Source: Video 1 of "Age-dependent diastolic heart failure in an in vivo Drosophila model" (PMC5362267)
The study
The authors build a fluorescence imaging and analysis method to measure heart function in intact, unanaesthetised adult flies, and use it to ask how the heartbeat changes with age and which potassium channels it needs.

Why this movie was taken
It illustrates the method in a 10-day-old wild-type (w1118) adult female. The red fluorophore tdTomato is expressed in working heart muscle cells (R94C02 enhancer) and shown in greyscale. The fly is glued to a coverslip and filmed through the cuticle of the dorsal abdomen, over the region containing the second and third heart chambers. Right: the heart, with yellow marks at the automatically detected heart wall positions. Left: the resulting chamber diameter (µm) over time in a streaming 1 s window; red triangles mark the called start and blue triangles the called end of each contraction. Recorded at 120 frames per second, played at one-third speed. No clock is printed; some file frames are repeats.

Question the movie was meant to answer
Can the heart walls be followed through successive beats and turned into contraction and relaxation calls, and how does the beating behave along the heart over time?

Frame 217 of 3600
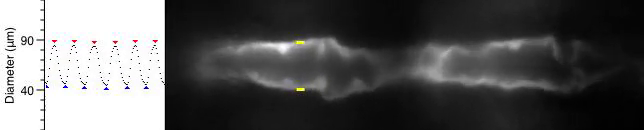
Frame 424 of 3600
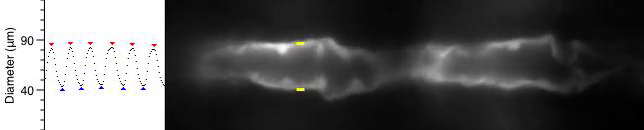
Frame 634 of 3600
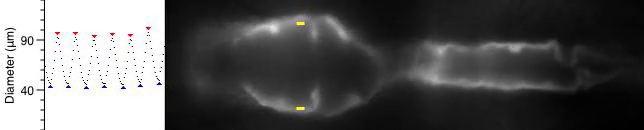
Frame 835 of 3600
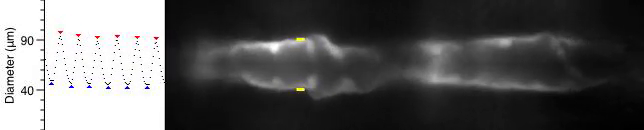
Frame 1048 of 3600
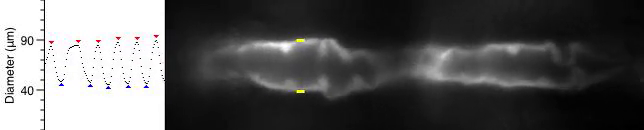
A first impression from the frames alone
The heart wall shifts lengthwise when the wave reverses, and shifts back when it returns. The bright spot on the wall works as a natural landmark. In the original direction it moves back and forth a little within each beat. From frame 484 it sits clearly farther from the neighbour, by roughly 10-15 µm judged against the diameter scale, and the infolded lips move with it until they lie right beside the detector mark. It stays displaced whether the chamber is narrow (519, 760) or wide (657, 691, 933), moves partly back around 835-899, and jumps back by 968 when the original direction resumes. Comparable landmarks on the neighbour seem to move less, so the tissue between them may be stretched rather than the whole fly sliding. In both directions the wall lies displaced toward the chamber that contracts first. Inference: the earlier-contracting segment, or longitudinal muscle beneath the heart, may pull the tube along its axis. An abdominal posture change linked to the reversal could also do it. The notes treat the beat as purely radial and miss this.

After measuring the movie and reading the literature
Fly heart wall slides lengthwise when beat reverses
In the three beating fly hearts measured, the wall of the tracked chamber sits about 6 to 10 micrometres closer to whichever end of the heart is starting the beat, and it slides over when the beat reverses; why it does so is not tested.

Two things come first. The cause could not be tested, and the check that the movement belongs to the heart rather than the body passed in only one of two wild-type flies.

The adult fly heart beats as a travelling wave that reverses every few seconds. In this movie the head is at left. The posterior chamber leads in frames 1-440, 990-1280 and 1760-2080, and the anterior end in 490-930 and 1320-1720.

The wall also moves lengthwise, as the first reader saw. With both chambers contracted, the wall spot, ostial lips and bump lie 9-11 µm further forward in retrograde beating; same-direction epochs agree within about 2 µm at spot and lips. The spot switches at all four boundaries between the five long epochs, and its position alone sorts 98-99% of frames. Later, when beating is irregular, the effect is weaker.

In this fly the waist moves 1.4-1.7 µm and the background 1-3 µm, so most of the shift is internal. The neighbour's upper wall also moves 7-10 µm, contrary to the reader, but its tracking controls are poorer and it follows its own beat amplitude better than direction.

In Video 2 the wild-type heart shifts 8-9.5 µm (r=0.82) and the beating sandman heart about 5.6 µm, with the same sign. That is three of three hearts. But the second wild-type's waist moves 4-5 µm and its background 3-11 µm, so there body movement may explain much of it; the mutant has no such control.

The wall moves toward the end that contracts first, opposite to expected flow (flow not measured). The leading explanation, at about 40%, is that early-contracting tissue pulls on relaxed tissue. Intermediate positions in two reversal pauses fit. Against it, longer standstills have no common rest position, the wall moves before the new wave is visible in the chamber, it drifts back before direction changes, and direction is confounded with filling of the posterior chamber (r=-0.84 with amplitude before frame 2100). Body movement timed with reversal, as described for the mosquito abdomen, and ventral longitudinal muscle, labelled in Fig 6B, remain open.

The source paper notes reversal; the passages and three figures examined show transverse measures and no lengthwise shift. Ten searches found no report, but older insect physiology is poorly covered. By inference, a detector fixed in the image reads different wall tissue in the two directions; whether this biases published diameters was not tested.

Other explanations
1. Posture, body-wall movement or pressure linked to reversal (about 30%). FOR: Video 2 waist moves 4-5 px and background bands 3-11 px, one as far as the wall; Video 1 background moves 1-3 px the same way; mosquito abdominal contractions are timed to reversals. AGAINST: in Video 1 waist and background move only 1-3 of 10 px; the background matches are modest (r 0.56-0.88, nearly as good at zero shift).
2. Changed filling or amplitude of the posterior chamber (about 15%). FOR: spot vs posterior amplitude r=-0.84 before frame 2100; for the neighbour's spot over the whole movie, amplitude (-0.80) beats direction lag (0.64). AGAINST: after 2100 the measured spot follows lag (0.79) far better than amplitude (-0.33). Direction and filling change together, so they are not separated.
3. Ventral longitudinal or alary muscle active around reversal (about 10%). FOR: shift begins before the new wave is seen in the chamber. AGAINST: not imaged.
4. Drag by flow (<5%): wrong sign for the expected flow, though flow was not measured.
5. Tilt, focus or detector artefact (<5%): texture tracking ignores the marks and systolic matches are 0.96-0.99; haze over the neighbour does change with direction.

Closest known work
Nearest opened: PMC5362267 (source; passages read): same movies, reports reversal, plots transverse motion. Left as new: the axial wall position depends on beat direction.
PMC2944847 (passages read): mosquito ventral abdominal contractions start in anterograde periods and end just after reversal; links body mechanics to reversal, but does not give heart-wall axial position in those passages.
PMC10822924 (passages read): alary and ventral longitudinal muscle anatomy; no direction-dependent shift in the passages.
PMC6121077 (passages read): mosquito retrograde openings; no wall shift in the passages.
PMC10130661 (passages read): only a citation to Dulcis and Levine 2005 on retrograde beats.
PMC13542457 (abstract opening only): cardiac matrix and beat direction in mosquitoes.
From memory, not opened: Wasserthal's work on reversal in flies, not found in this collection; it could contain related movement.

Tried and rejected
Left end and neighbour upper ostium: tracking jumped or matched ambiguously (+20, -24 px), not used for claims. Frequencies in a check used a wrong frame rate and are replaced by a check. Whole-abdomen sliding is rejected for Video 1 only, not for Video 2. Chamber filling is not rejected: it is correlated with direction. Lower lip swings about 15 px within a beat in anterograde epochs, so the spot is the main readout. In Video 2, one diastolic lip match hit the search limit and was discarded, the region behind the lips gave 14-15 px in systole but 3-5 in diastole, and the neighbour's ostium gave only 2-4, no more than its waist. Onset relative to the first reversed wave cannot be resolved at 50 ms sampling.

